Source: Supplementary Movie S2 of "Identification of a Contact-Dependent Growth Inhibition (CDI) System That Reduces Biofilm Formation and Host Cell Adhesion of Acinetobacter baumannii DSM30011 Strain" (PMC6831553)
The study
The authors examine two CDI loci in this strain. CDI systems deliver the C-terminal part of a CdiA protein (CdiA-CT) into neighbouring bacteria; a partner CdiI protein is encoded beside it. Each CdiA-CT is produced from a plasmid inside E. coli, with or without its CdiI, and the cells are filmed live.

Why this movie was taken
It is the condition with CdiI2, paired with a movie of CdiA2-CT alone. E. coli MG1655 carries hupA fused to mcherry at its own locus. HU binds DNA non-specifically, so red reports chromosome (nucleoid) organisation; the grey image appears to be phase contrast. CdiA2-CT is induced with arabinose in a microfluidic chamber at 37°C, in the presence of CdiI2. Single panel, wide-field, one frame every 10 min, printed clock 0 to 180 min. Scale bar 5 µm.

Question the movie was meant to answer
How do nucleoid organisation, cell shape, growth and division behave over time when CdiA2-CT is induced in the presence of CdiI2?

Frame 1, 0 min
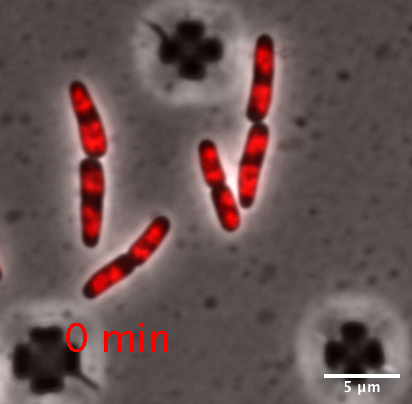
These E. coli are rod-shaped cells that elongate, copy their chromosome, pull the two copies apart and divide at midcell. HU-mCherry coats the DNA, so it shows each nucleoid inside cytoplasm that appears dark in phase contrast. In natural CDI, a neighbour delivers the CdiA-CT toxin on contact. Here the plasmid makes CdiA2-CT inside the cell, so delivery is bypassed and only the toxin's action is tested. In other CDI systems, many CT domains are nucleases, and the cognate CdiI usually binds its toxin and blocks it. The question is whether CdiI2 lets the cell cycle run on despite induction. An unprotected DNA-damaging toxin would probably disturb the nucleoid and block division, giving filaments.

At 0 min the cells look healthy and in active cycle. All four pairs are at or near the end of division: two are still joined at a constriction, while the other two have nearly or fully separated. DNA is cleared from every division site, so segregation is keeping pace with septation. The longer daughters, about 5 µm, already hold two separate nucleoids; the shorter ones, about 3 µm, have bilobed nucleoids, consistent with ongoing replication and segregation. DNA-free poles and smooth outlines show no sign of damage. One frame cannot show growth rate or how much toxin is present.

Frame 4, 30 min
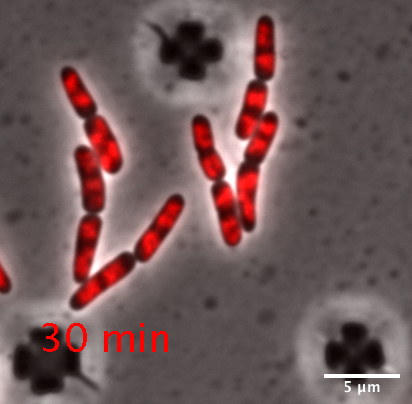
Growth, chromosome segregation and division are all continuing half an hour into the movie, as expected if CdiI2 is neutralising the toxin. The cells' total area rose about 1.4-fold, in two equal steps of roughly 1.17-fold. The 10 and 20 min images are the same picture, so this is a repeat rather than a pause. If each real step took ten minutes, the doubling time is near 43 min; taking the clock literally gives about an hour.

Three of the four long cells have split at midcell into daughters of about 4 µm, and the fourth is deeply constricted. The short cells have elongated to about 4.5–5 µm. In one, a new constriction lies between separated nucleoids, so its septum is probably closing over DNA-free cytoplasm. No filament has formed, and most nucleoids remain compact and lobed.

One new daughter in the left-hand group has HU-mCherry about a third dimmer than its neighbour's, but its nucleoid is just as uneven and its outline is normal. Lower HU content or focus could explain this, so it is not evidence of damaged DNA. Toxin may still be accumulating, so protection is not yet proven.

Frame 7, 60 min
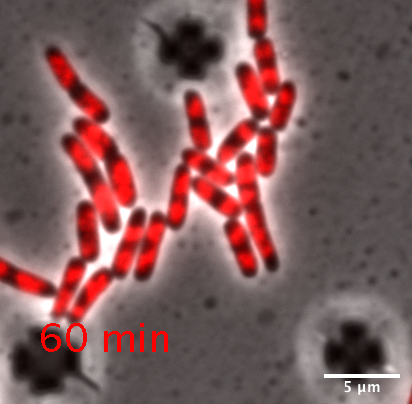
Induction has still not stalled the E. coli cell cycle, which points to effective protection by CdiI2. The twelve followed cells have become twenty: eight divided and four are still dividing, in each case between separated nucleoids. The newborns are about 3–4 µm long, and many already hold two nucleoid masses, so the next round of segregation is under way.

The four undivided cells are about 6–8 µm long. Three are in the left-hand group, with one on the right. They lengthened 1.6–1.7-fold and most show a midcell constriction, so they look like late dividers rather than filaments blocked in septation. That growth implies a doubling time near 40 min.

The dim daughter now has two separate nucleoids, so its chromosome copies are still being pulled apart. Its HU signal rose along with its neighbours', and its lower half has turned paler in phase contrast, perhaps because it tilts out of focus. That lower nucleoid and the neighbour's lower one look broad and smooth, but most of their signal is at the display maximum, so smoothness there cannot be read as decondensation.

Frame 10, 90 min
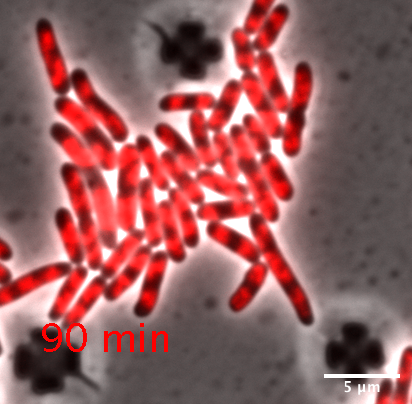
Growth and division are accelerating the colony's expansion, so CdiI2 still appears to protect most cells. The followed population has nearly doubled in 30 minutes, from 20 cells to roughly 35–40. Most newborns are 3–4 µm rods with compact, lobed nucleoids, and their elongation and pushing have merged the two groups into one packed patch. Three of the four late dividers have now separated, confirming they were delayed rather than blocked.

The fourth, descended from the dim daughter, spans almost 9 µm, and I can't tell whether its septum has closed. A DNA-free gap still separates its two DNA masses. Its lower half is broad and has grown paler in phase contrast, which lifts the whole region to the display maximum; the smooth look of that nucleoid therefore says nothing reliable about DNA packing. What remains is late division with pale cytoplasm. Partial escape from immunity is possible, but focus or a tilt in the crowd could also give the paleness.

On the right, a daughter of a late divider has reached about 8 µm, with several nucleoid masses spaced along it. Segregation continues there, probably ahead of septation.

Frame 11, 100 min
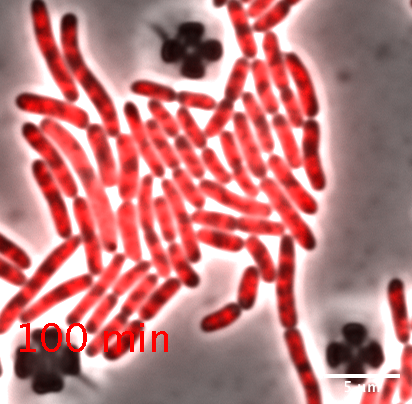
The E. coli are still growing and dividing quickly, as expected if CdiI2 keeps most of the toxin neutralised. The population now exceeds 50 cells in view, and several traceable lineages have lengthened 1.3–1.5-fold since the last frame. That is very fast for 10 min, and focus and brightness also change abruptly here, so the real interval is probably longer than the clock suggests. The 8 µm cell on the right has divided into daughters of about 6 µm and at least 5 µm, each with several nucleoid masses. Its length therefore reflected segregation running ahead of septation, not a division block.

The pale cell remains the exception. Its outline still looks continuous across the DNA-free midcell, so it is probably one undivided cell of about 10 µm, and it lengthened only about 1.1-fold, less than its neighbours. Its cytoplasm is paler still, and its lower nucleoid is entirely at the display maximum, so DNA packing there cannot be judged. The broad cell beside it has divided. Partial escape from immunity and poor focus in the crowd both remain possible for the pale cell's delay.

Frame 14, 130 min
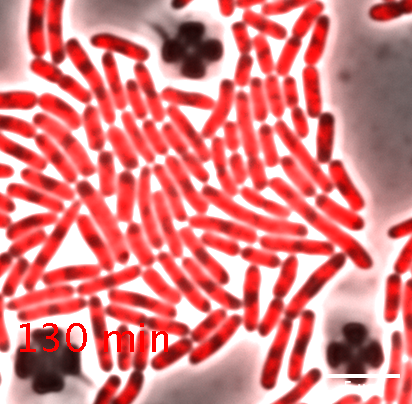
The E. coli are still completing full rounds of growth, segregation and division, so the case for CdiI2 protection is stronger. The field now holds roughly 90–100 cells, though some have crossed its edges. Below the patch, a 6 µm cell reached about 9 µm at 120 min, constricted between nucleoids, then split into daughters of about 5 µm. That 1.7-fold lengthening gives a doubling time near 40 min.

The pale cell had divided by 110 min, so its length meant delay, not a division block. Its upper daughter now has two separated DNA masses; the lower is still pale and too bright on the display for its nucleoid to be read. Any toxin escape there was mild at most.

HU-mCherry looks more continuous inside the patch than in edge cells. Signal over the cell-free chamber posts has risen about 1.6-fold since 100 min, which shows out-of-focus haze building up, and a third of the cell area is now at the display maximum. Both hide the DNA-free zones, so mild decondensation can be neither claimed nor excluded. One cell toward the right has reached about 9 µm without an obvious septum; its DNA-free gap suggests another late divider, but that is untested.

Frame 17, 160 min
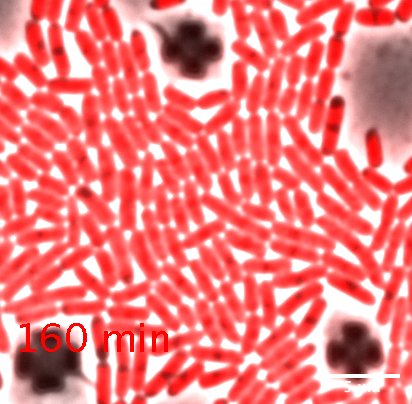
The E. coli are still growing and dividing throughout the packed layer, so CdiI2 protection continues to hold. The field has gone from 90–100 cells to probably more than 150, an underestimate of growth because others were pushed out. Most cells are now 2.5–4 µm and the longest about 6 µm; none resembles a filament. The 9 µm cell split at its DNA-free gap by 140 min into daughters of roughly 4 and 5 µm, so it too was a late divider.

Beside the open area, one 4 µm cell lengthened, cleared DNA from midcell by 150 min, and now looks divided there. The rod just below it grew only about 1.2-fold in 30 min, a doubling time near 110 min instead of 40, yet its DNA has become two masses with a clear gap. Growth has slowed in that cell while segregation goes on.

HU-mCherry became smoother in formerly crisp edge cells as neighbours surrounded them, while an isolated cell that entered by 150 min keeps a compact nucleoid and DNA-free poles. Signal over the cell-free posts keeps rising and about 85% of cell area is at the display maximum, so haze and display limits explain the smoothness without any decondensation, though they could hide a mild one.

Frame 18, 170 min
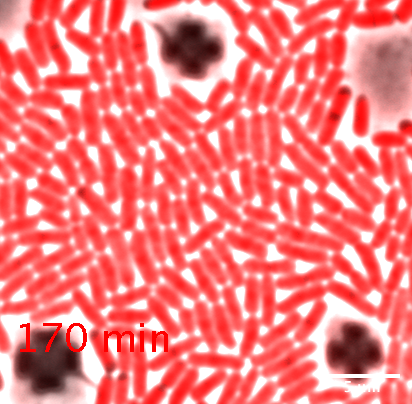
The E. coli are still finishing divisions in the packed layer, so CdiI2 protection appears to hold almost three hours into the movie. In the middle of the layer, a cell of about 5.4 µm has become two daughters of roughly 3 µm, and at least one long cell toward the right has also split. No filament has appeared.

Beside the open area, the rod with two DNA masses keeps its clear midcell gap but shows no convincing septum yet. It lengthened only about 1.03-fold and the isolated cell not measurably, against nearly 1.2-fold expected for a 40 min doubling time. One interval alone could be measurement error, but the rod has gained only about 1.25-fold since 130 min, a doubling time near two hours. Growth has slowed in this cell, perhaps as crowded cells compete for nutrients.

The rod's DNA-free zone has faded at the pole abutting neighbours, yet remains at midcell and at the exposed pole. Almost all other cell area is at the display maximum. The local fading fits haze from neighbours pushing the signal to that limit better than decondensation, though local nucleoid movement could contribute.

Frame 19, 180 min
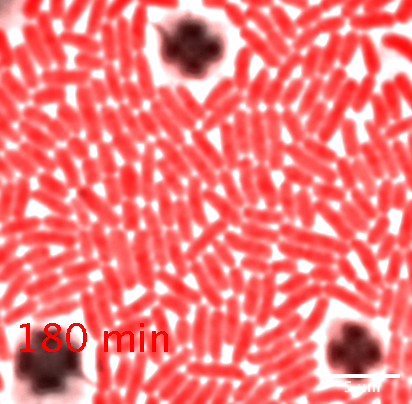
The E. coli are still growing and dividing at the last time point, so three hours of CdiA2-CT induction with CdiI2 have not arrested the cell cycle. Near the former open area, a rod of about 4.5 µm appears to have split into daughters of roughly 2.5 µm that have swung apart at their new poles. Its long neighbour grew only about 1.1-fold and remains undivided. Cells pushed outward by growth now fill much of that space, and none resembles a filament.

The rod with two DNA masses lengthened about 1.1-fold, making 1.35-fold since 130 min, so its slow growth in the crowd is sustained. Its midcell and polar DNA-free zones have almost vanished, as they have in the cell now lying against it, probably the formerly isolated one. Nearly all cell area is at the display maximum, so haze from the crowd is enough to erase these gaps, and nucleoid packing can no longer be judged.

Protection by CdiI2 is the likely explanation. In the paired movie of CdiA2-CT alone, cells became undivided filaments with HU-mCherry spread along them, so the toxin is active when unprotected.

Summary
E. coli elongates, copies and separates its chromosome, then divides at midcell; HU-mCherry marks the nucleoid. Here arabinose induces CdiA2-CT inside the cell, bypassing contact delivery, while CdiI2 is present. In other CDI systems, the immunity protein binds its toxin and blocks it [PMC9086364], so CdiI2 probably does the same.

At 0 min, four pairs were finishing division over DNA-free sites. By 60 min, twelve followed cells had become twenty, and most held lobed or paired nucleoids. Growth then implied a doubling time near 40 min. Between 60 and 90 min the followed population nearly doubled, and by 100 min over 50 cells were in view. Some cells reached 8–10 µm, but those I could trace divided, including a pale cell by 110 min and a 9 µm cell by 140 min, so they were delayed rather than blocked. A dense layer of over 150 mostly 2.5–4 µm cells had formed by 160 min. Divisions continued to 180 min without filaments, although one traced rod slowed to a doubling time near two hours from 130 min. The clock is approximate: the 10 and 20 min images are identical, and growth between 90 and 100 min is too large for ten minutes.

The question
With CdiI2 present, growth and division continue for three hours after induction, and the cells stay rod-shaped without lasting filamentation. The 0, 60, 100 and 160 min frames show this clearly. Nucleoids are compact or lobed and segregate normally in most cells until about 100 min; afterwards only exposed cells can be judged, as at 160 min. At 180 min, haze and a display driven to its maximum make nucleoid organisation unreadable.

The movie therefore answers clearly for growth, shape and division, and partly for the nucleoid. The paired toxin-only movie gives the contrast: by 60 min HU-mCherry spreads along many cells, and by 100 min several are undivided filaments longer than 12 µm. CdiA2-CT is thus active, and protection by CdiI2 is the best explanation here, though toxin levels are not measured in either movie.

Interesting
1. One lineage had pale cytoplasm and late division (60–110 min); its nucleoid was too bright on the display to judge. A brief imbalance between toxin and CdiI2 could explain the delay, but so could focus or tilt. My confidence is low. With another CdiA DNase toxin, some cells are intoxicated when immunity is insufficient, and mild cases recover [PMC12607911]. In the paper's RecA-GFP movie with CdiI2, a few cells carry bright foci around 90–110 min while most keep dividing, so mild damage in a minority is plausible, although those are other cells. Tagged CdiI2, RecA-GFP and z-stacks in the same cells, with a no-toxin control, would test it.

2. Several long cells held multiple separated nucleoids before dividing (about 90–130 min), and later cells were mostly shorter. Septation may first lag behind segregation, then cells become smaller as growth slows in the crowd. I am fairly sure of the size change but not its cause. In batch culture, E. coli shrinks as nutrients run out and keeps its size when fresh medium is supplied [PMC13018629]. Lineage tracking with FtsZ and faster medium flow, with and without induction, would separate nutrient limitation from mild toxin action.

3. Crisp, exposed nucleoids lost their DNA-free poles when neighbours surrounded them (160–180 min). Signal also rose over cell-free posts, so haze is real, and nearly all cell area reached the display maximum. These suffice to explain the loss; mild decondensation remains untestable here. The unclipped images, or confocal imaging with a separate DNA dye, would decide.

